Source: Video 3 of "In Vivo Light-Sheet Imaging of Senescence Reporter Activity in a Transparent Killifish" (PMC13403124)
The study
A methods paper on imaging living, anaesthetised African turquoise killifish (Nothobranchius furzeri) in a Zeiss Lightsheet Z.1. The fish are from a transparent line lacking body pigment cells and carry a GFP reporter driven by cdkn1a (p21), used as a readout of senescence-associated cell cycle arrest.

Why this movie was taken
It is one of several short recordings documenting the vital parameters (heartbeat, blood flow, gill movement) checked between fluorescence acquisitions. It shows the region at the base of a fin in a fish 17 days post-hatching, lateral view. The caption does not state the genotype of this individual. The fish was glued by the tip of its caudal fin to a support and submerged in tricaine anaesthetic solution (chamber set to 26 °C). This is the microscope's overview camera view, not GFP fluorescence; no marker is shown. It was filmed off the monitor with a smartphone, so the mouse pointer belongs to the screen. Single panel; no clock or scale bar, and frame interval is not stated.

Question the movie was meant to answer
Is there blood flow in this region while the fish is mounted, and if so, where and how does it behave?

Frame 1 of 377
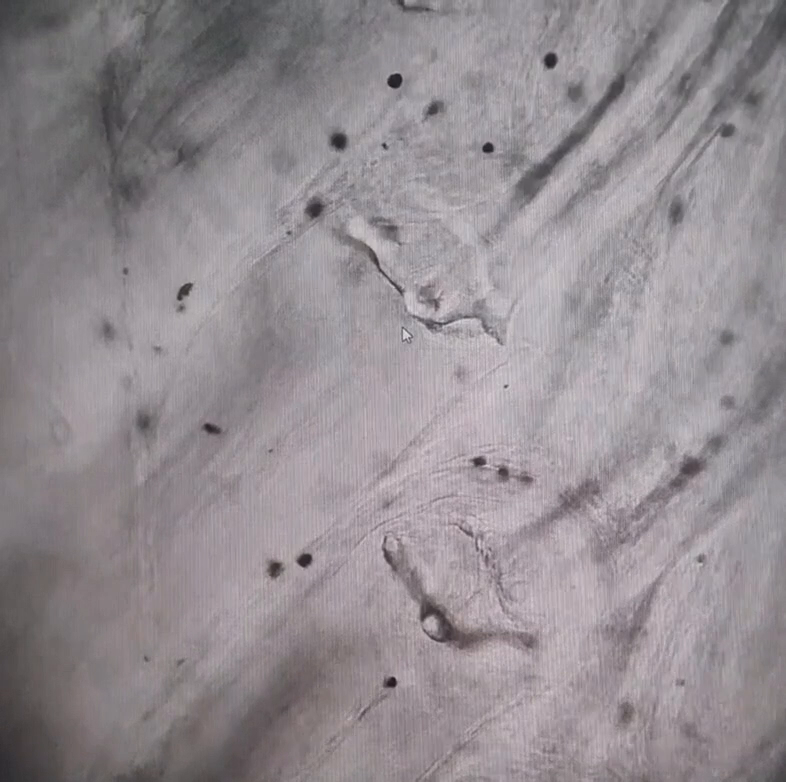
The base of a fin is a mechanical and vascular junction, where skeletal supports meet the fin rays, small muscles move the rays, and vessels carry blood out and back. In other teleosts, the heart drives nucleated red cells through arteries into the fin, and they return through veins, usually more smoothly than in the pulsed arterial supply; in the zebrafish caudal fin each ray holds an artery flanked by two veins (PMC12924073). Tricaine blocks voltage-gated sodium channels, and at usual larval zebrafish doses it silences nerve more than muscle (PMC4121177); too much also depresses breathing and heartbeat. Flow here therefore tests whether the mounted, anaesthetised fish still perfuses a peripheral tissue.

With little body pigment to block light, the tissue is visible without a label through absorption and refraction. Parallel oblique bands probably mark fin supports or rays and the soft tissue between them, while the two sharply refracting, angular outlines may be skeletal ends or joints, though scale or skin edges are possible. A grainy patch between bands could be packed blood cells or simply textured tissue. The scattered dark, round bodies look too large and isolated to be a stream of red cells; residual pigment cells or surface particles are alternatives. The tissue appears intact, but one frame cannot show perfusion: only cells moving repeatedly along a fixed path would identify a working vessel.

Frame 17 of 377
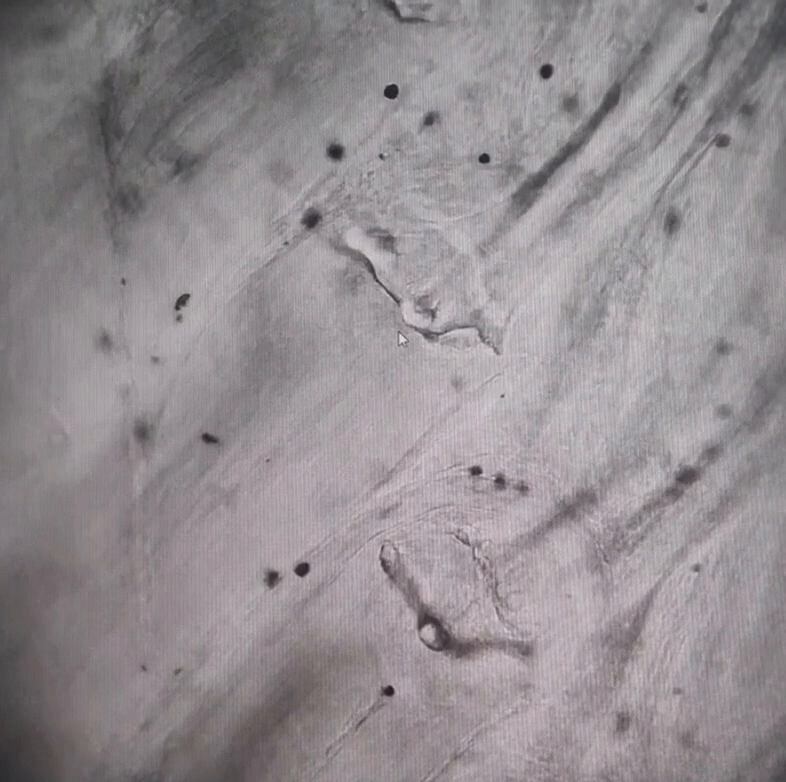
The fin base is perfused: blood cells, most likely red cells, are already moving through a thin vessel that leads away from the solitary dark body below the lower outline. Small dark and bright grains follow one another down this vessel, away from the lower outline, advancing about one dark-body width every six frames. Repeated movement along one fixed path is what circulating cells do; fixed tissue, screen flicker or a focus shift would not carry grains steadily in one direction. A fainter lane of grain slides more slowly over the upper outline toward the broad dark band beyond it. Grain also turns over between the contours that arch around the lower outline, but its direction is not yet secure in so short a stretch.

The dark bodies hold their positions in the tissue, so they are not circulating; residual pigment cells are likelier, though adhered debris is possible. The fin base drifts as a unit, somewhat farther than the screen pointer, so both the camera and the fish or stage probably move. The supports keep their spacing, with no sign that fin muscles are moving the rays, as expected under tricaine.

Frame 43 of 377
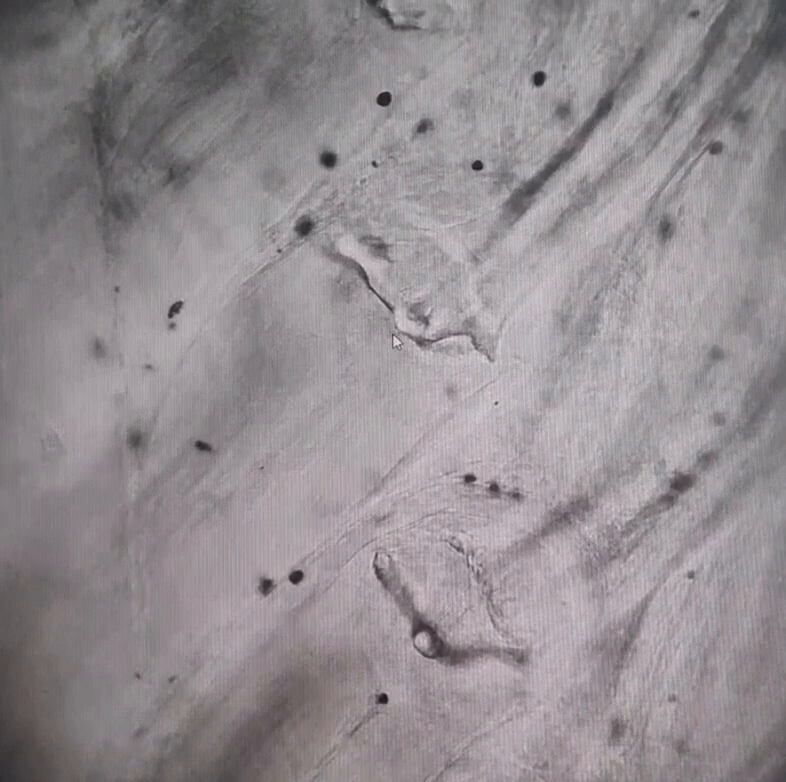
Blood is running in opposite directions through neighbouring vessels, as expected where supply and return lie side by side. The contours arching over the outer end of the lower outline enclose moving cells: in the main lane, grain travels from beside the pair of dark bodies, over the outline, toward the row of three. Along the outer side of that arch, a slower lane runs the other way. The thin vessel below the lower outline continues to carry cells away from its solitary dark body. Camera movement cannot do this, because it would shift both lanes of a pair in the same direction. Which lane is arterial and which venous cannot be told without knowing which side leads to the body.

The dark fleck inside the arch and the three dark bodies keep their places while cells pass, so they are fixed structures. The fin base stays mechanically quiet and creeps as a unit, partly with the pointer. No ray twitches, consistent with fin muscle left without nerve drive under tricaine.

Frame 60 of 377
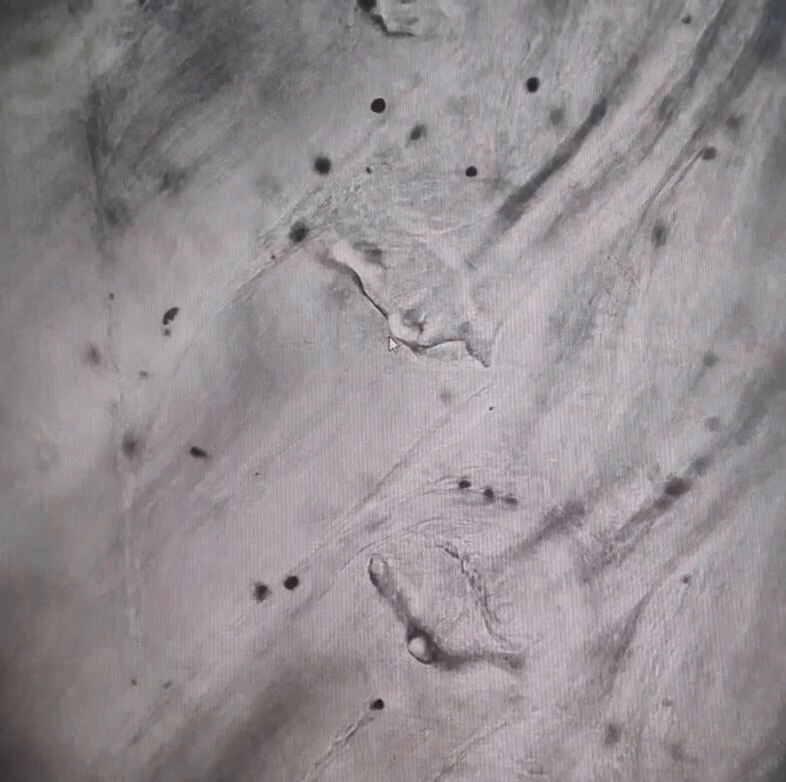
Circulation at the fin base continues, and the return or supply lane on the outer side of the arch is especially clear in this stretch. Cells there creep away from the row of three dark bodies, about one dark-body width every ten frames, opposite to the faster main lane beside them. Past the row, the main stream bends down the far side of the lower outline, so the arching vessel wraps the joint-like outline rather than ending at it. Another slow stream approaches the lower outline from the far supports. Cells in each path keep to the same route, which marks these as vessels.

The narrow grainy strip past the outer end of the upper outline shows no such travel. Its grain changes no more than tissue of similar texture, so its rearrangement is better explained by screen flicker and compression. The supports, dark bodies and both outlines creep together, partly with the pointer; no ray swings.

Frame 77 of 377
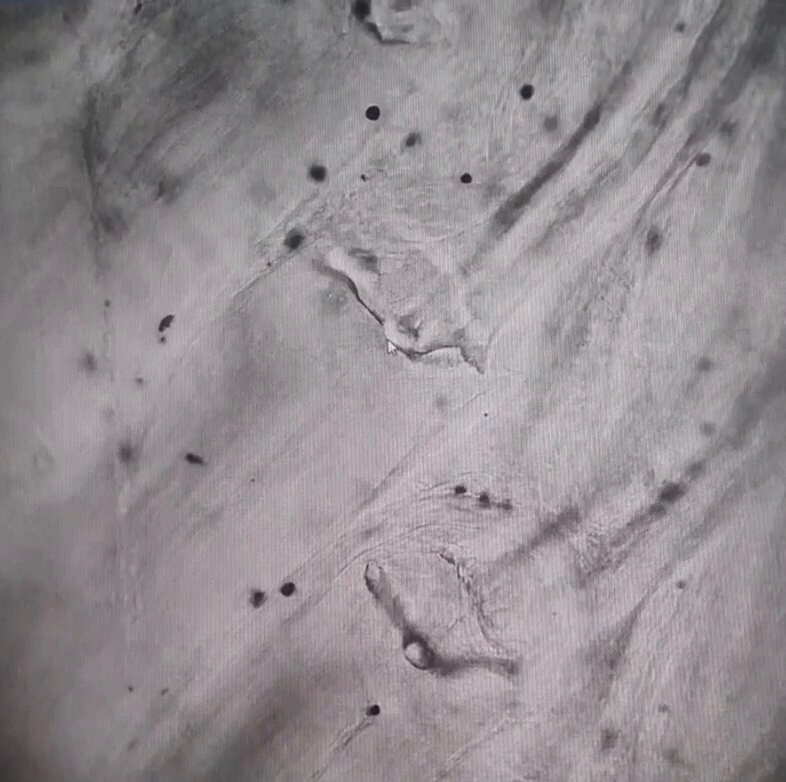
A dark clump, probably a few red cells together, travels through the tissue between the broad dark band and the grainy patch, moving away from the upper outline. It covers about two and a half dark-body widths in this interval, while the supports around it stay fixed. Close beside or beneath it, other streams in the same bundle have been moving toward the outline, so this support too carries vessels of opposite direction. The thin vessel below the lower outline also keeps running, now faster than before, at about one dark-body width every four frames. The cause of this quickening is not shown; changing cell spacing or a change in flow would both fit.

The narrow strip beside the outer end of the upper outline still has changing grain but no movement along it, so it is not a convincing vessel. The supports, outlines and dark bodies creep on together, about twice as far as the pointer. No ray twitches, so fin muscle still appears quiet.

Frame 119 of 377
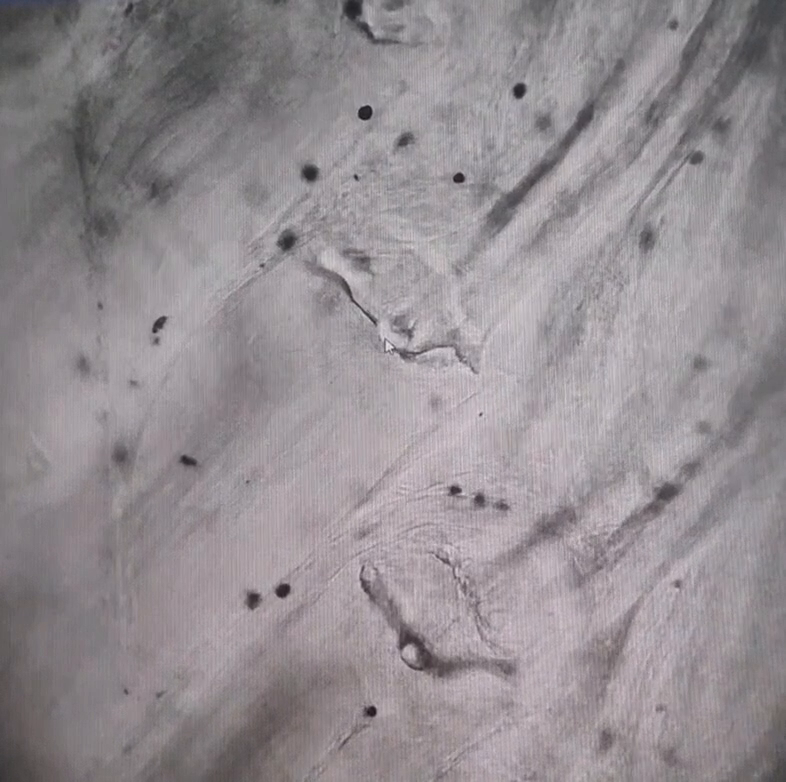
Blood keeps flowing through the arching vessel around the lower outline and through the thin vessel below it, still in opposite directions. The main stream rises past the pair of dark bodies, crosses over the outline and turns down its far side, where it slows to about half its earlier pace. A wider, deeper or differently angled vessel there could make the same cells appear slower. The slow stream from the far supports still approaches this bend, so the region beside the lower outline probably is a vascular junction.

The grainy patch between the supports also turns over more than other tissue of similar texture. Its grain tends to move quickly toward the broad dark band, which suggests fast cells in a small vessel, although no single one can be followed. The broad dark band itself keeps its width and darkness with no travelling grain, so it is more likely muscle or a skeletal margin.

The tissue neither bends nor twitches. A slight whole-field rotation, probably from the phone, makes upper structures shift farther than lower ones.

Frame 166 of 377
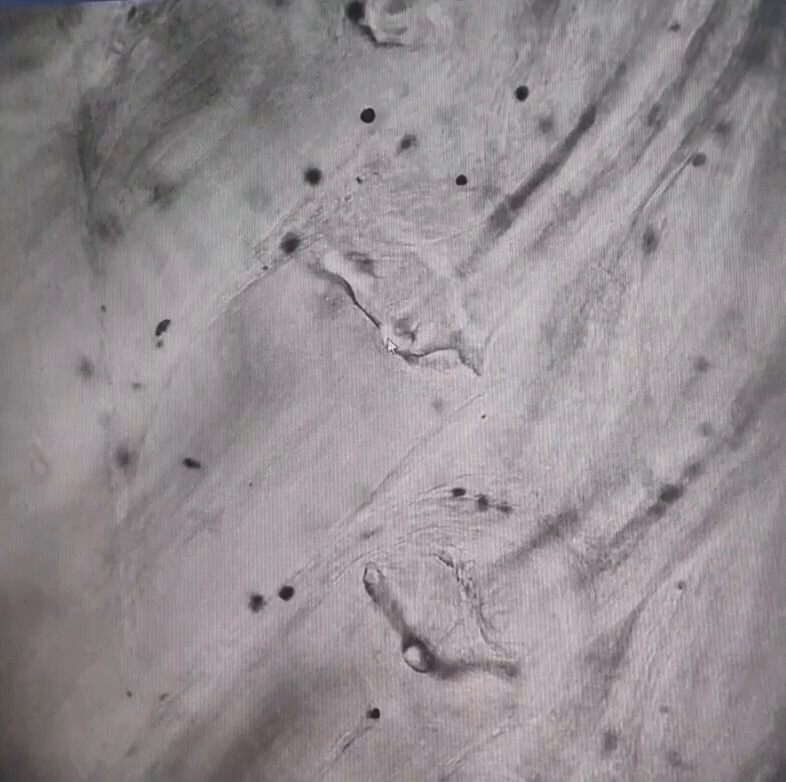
The arching vessel still carries a continuous stream of cells, and some of it now visibly leaves by a short side branch. Near the end of the row of three dark bodies, the main stream continues down the far side of the lower outline, while grain in the branch moves quickly toward the upper outline. A division of this kind would distribute blood to neighbouring supports, though two vessels crossing at different depths could look the same. Separate dark clumps follow one another along the main lane at about one dark-body width every four to five frames, with no stop or reversal.

In the grainy patch between the supports, fast grain again tends toward the broad dark band, which strengthens the case for a vessel there. The beaded look of the strip beside the upper outline's outer end does not travel along the strip, so beads alone are not evidence of flow. The rays stay still, and the tissue only creeps as a unit.

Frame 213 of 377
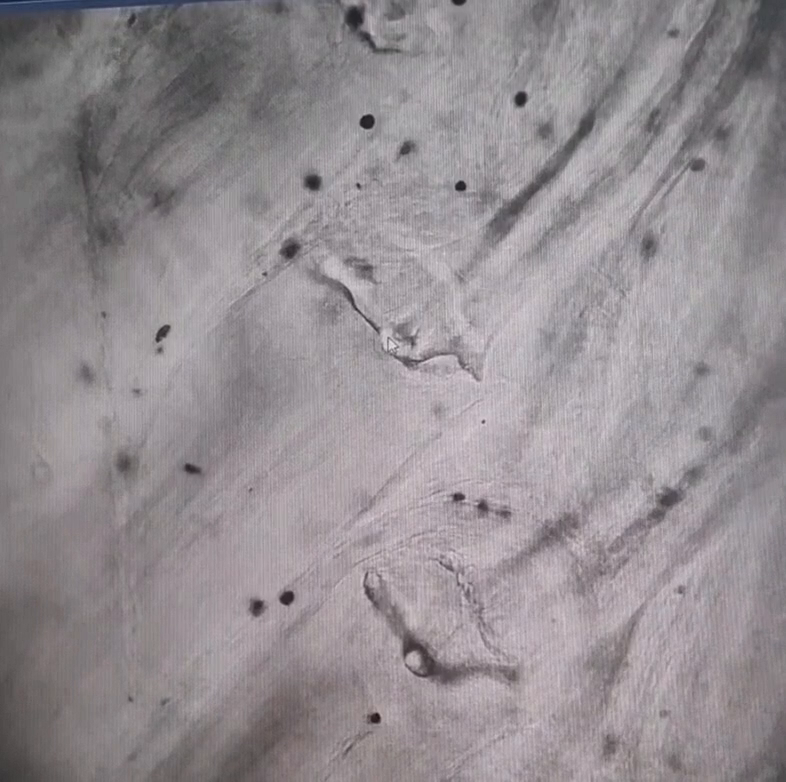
A dark clump of cells, or one large cell, passes over the outer end of the lower outline inside the arching vessel. It can be followed from about frame 203, just past the pair of dark bodies, for more than two dark-body widths toward the row of three. The pair and the arching contours stay where they are, so this is a cell moving through a vessel and not drift. More clumps enter the same lane behind it. The side branch near the row still carries grain toward the upper outline, and the thin vessel below keeps the opposite course. Perfusion therefore continues without a visible pause. A regular beat does not stand out, but uneven cell spacing could hide one.

The strip beside the upper outline's outer end shows changing contrast but no travel. The surrounding tissue neither twitches nor pulses, consistent with quiet fin muscle under tricaine. It creeps as a unit past a nearly stationary pointer, so some drift may belong to the fish or stage.

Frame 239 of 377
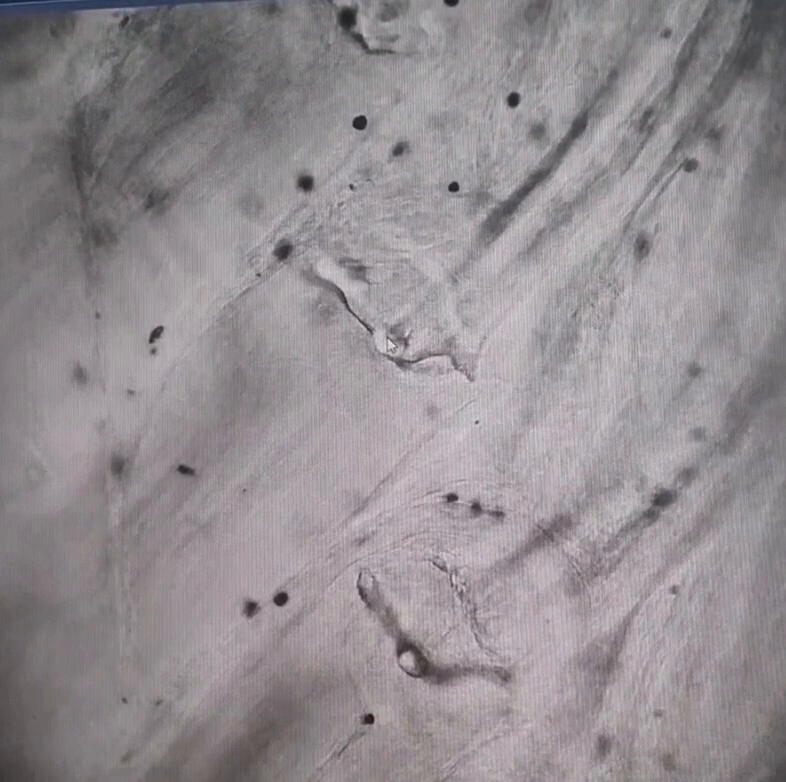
The main vessel delivers a well-spaced file of cells toward the lower outline. One dark clump approaches the pair of dark bodies steadily, covering about six dark-body widths in this interval, which is roughly one width every four frames. Its even advance, without stepping back or stopping, shows that pressure is still driving blood through this part of the fin base. The lane over the upper outline also carries faint grain toward the broad dark band, echoing on a smaller scale the stream that arches over the lower outline. A repeated vessel loop at each support is a reasonable guess.

The grainy patch between the supports keeps turning over more than tissue of similar texture, so fast cells remain probable there, though their direction is hard to read in this stretch. The tissue slides as a rigid unit while the pointer and monitor edge stay almost still, so this drift belongs mostly to the fish or stage. No ray bends or twitches, consistent with quiet fin muscle under tricaine.

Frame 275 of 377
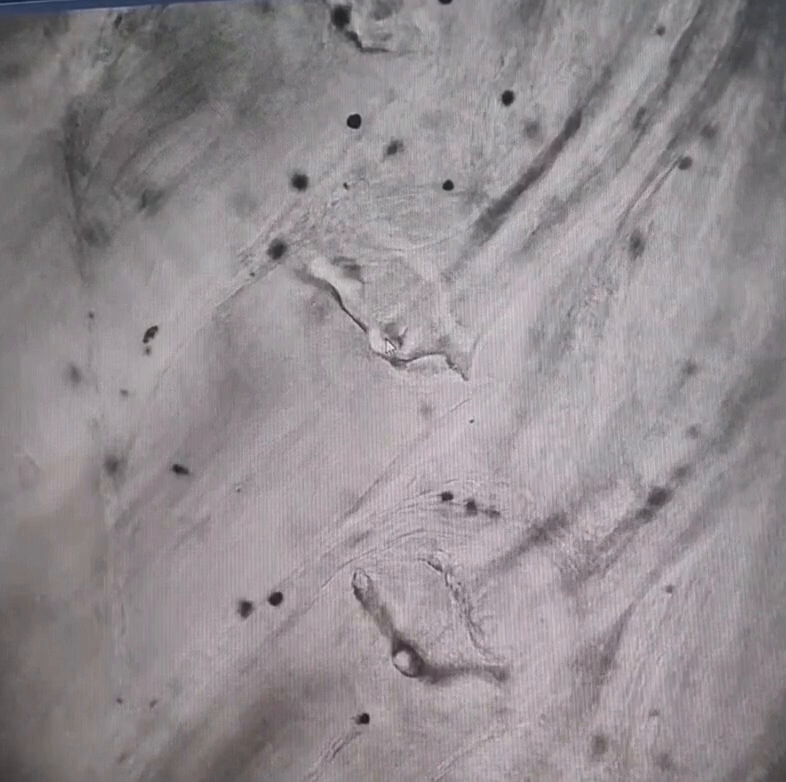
The clump approaching the lower outline passes the pair of dark bodies and continues into the arch, followed by others along the same curved lane. This is sustained one-way circulation. Beside the broad dark band, slow streams toward the upper outline stand out most clearly now, moving at well under half the pace of the arching stream. A faster stream beside them runs away from the outline, so cells pass in both directions within one support. Slow and fast lanes side by side would fit a drainage vessel beside a supply vessel, but lumen width and depth also set the apparent speed, so I do not assign artery and vein.

The nested contours around the lower outline include the walls or margins of this flowing channel, although fibrous tissue around a joint may lie with them. The grainy patch between the supports fades and sharpens as a whole, which compression could do, so I read no pause in flow from it. The fin base drifts as a unit, and no ray twitches.

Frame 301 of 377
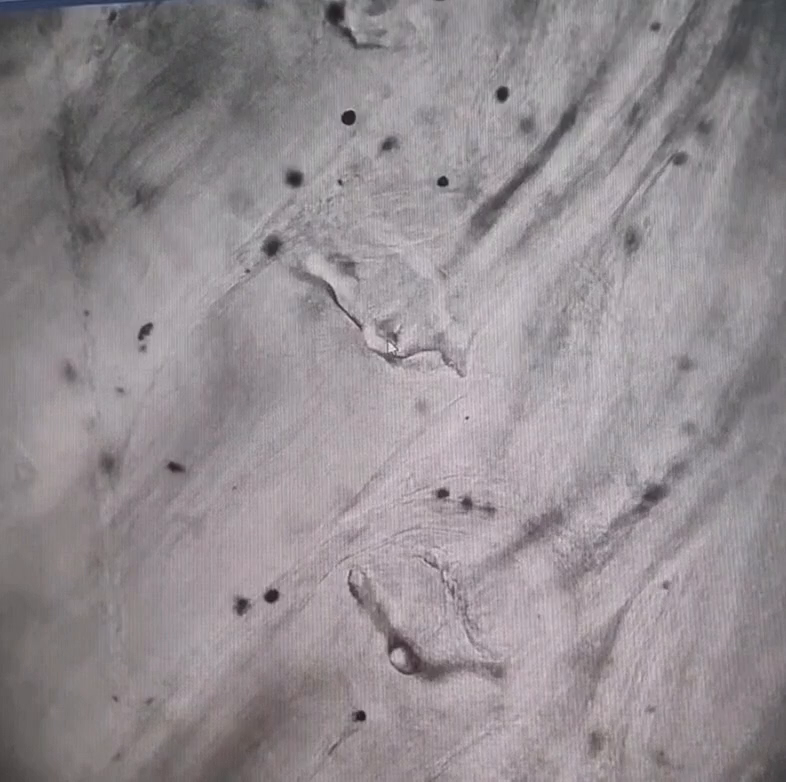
Blood still flows around the lower outline at much the same pace, with cells rising over it past the fixed dark bodies and turning down its far side. The bend is particularly clear here, so the main stream continues past the row of three dark bodies instead of ending among them. The pair of opposite lanes beside the broad dark band also persists. Flow that keeps its route and direction this long argues against local clotting or compression of these vessels by the mount.

In the grainy patch between the supports, grain turns over faster than in similar tissue but cannot be followed, so fast flow there remains probable and its direction unread. Fine straight edges in the strip by the upper outline's outer end stay in place with no grain travelling between them; they are more likely the margins of a support than a visibly flowing vessel.

The fin base creeps on as a unit while the pointer shifts slightly the other way, so the fish or stage is probably still moving. No ray twitches, consistent with continued anaesthesia.

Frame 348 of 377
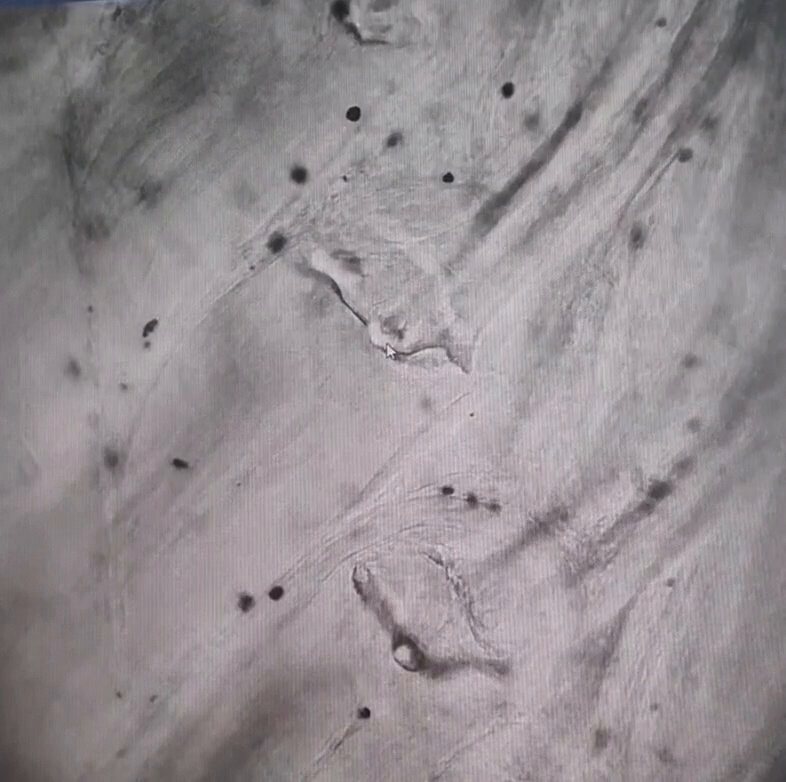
The fin base remains well perfused, and several dark clumps now follow one another closely through the arching vessel. They pass the pair of dark bodies and move on over the lower outline, more crowded than the single clumps seen earlier. This suggests that red cells arrive in uneven groups, which is common in small vessels; it does not by itself show faster flow, since the pace is little changed. The thin vessel below still carries cells the other way. More dark clumps travel away from the upper outline beside the broad dark band.

The grainy patch between the supports keeps its rapid turnover. The fleck within the arch and the dark bodies stay fixed as cells pass, so neither is part of the stream. The sideways drift of the tissue has reversed while the pointer shifts the opposite way, so the fish or stage probably still moves, but the drift is not a steady settling. No ray bends or twitches. Continuing flow shows that the circulation is still being driven, although the heart is out of view.

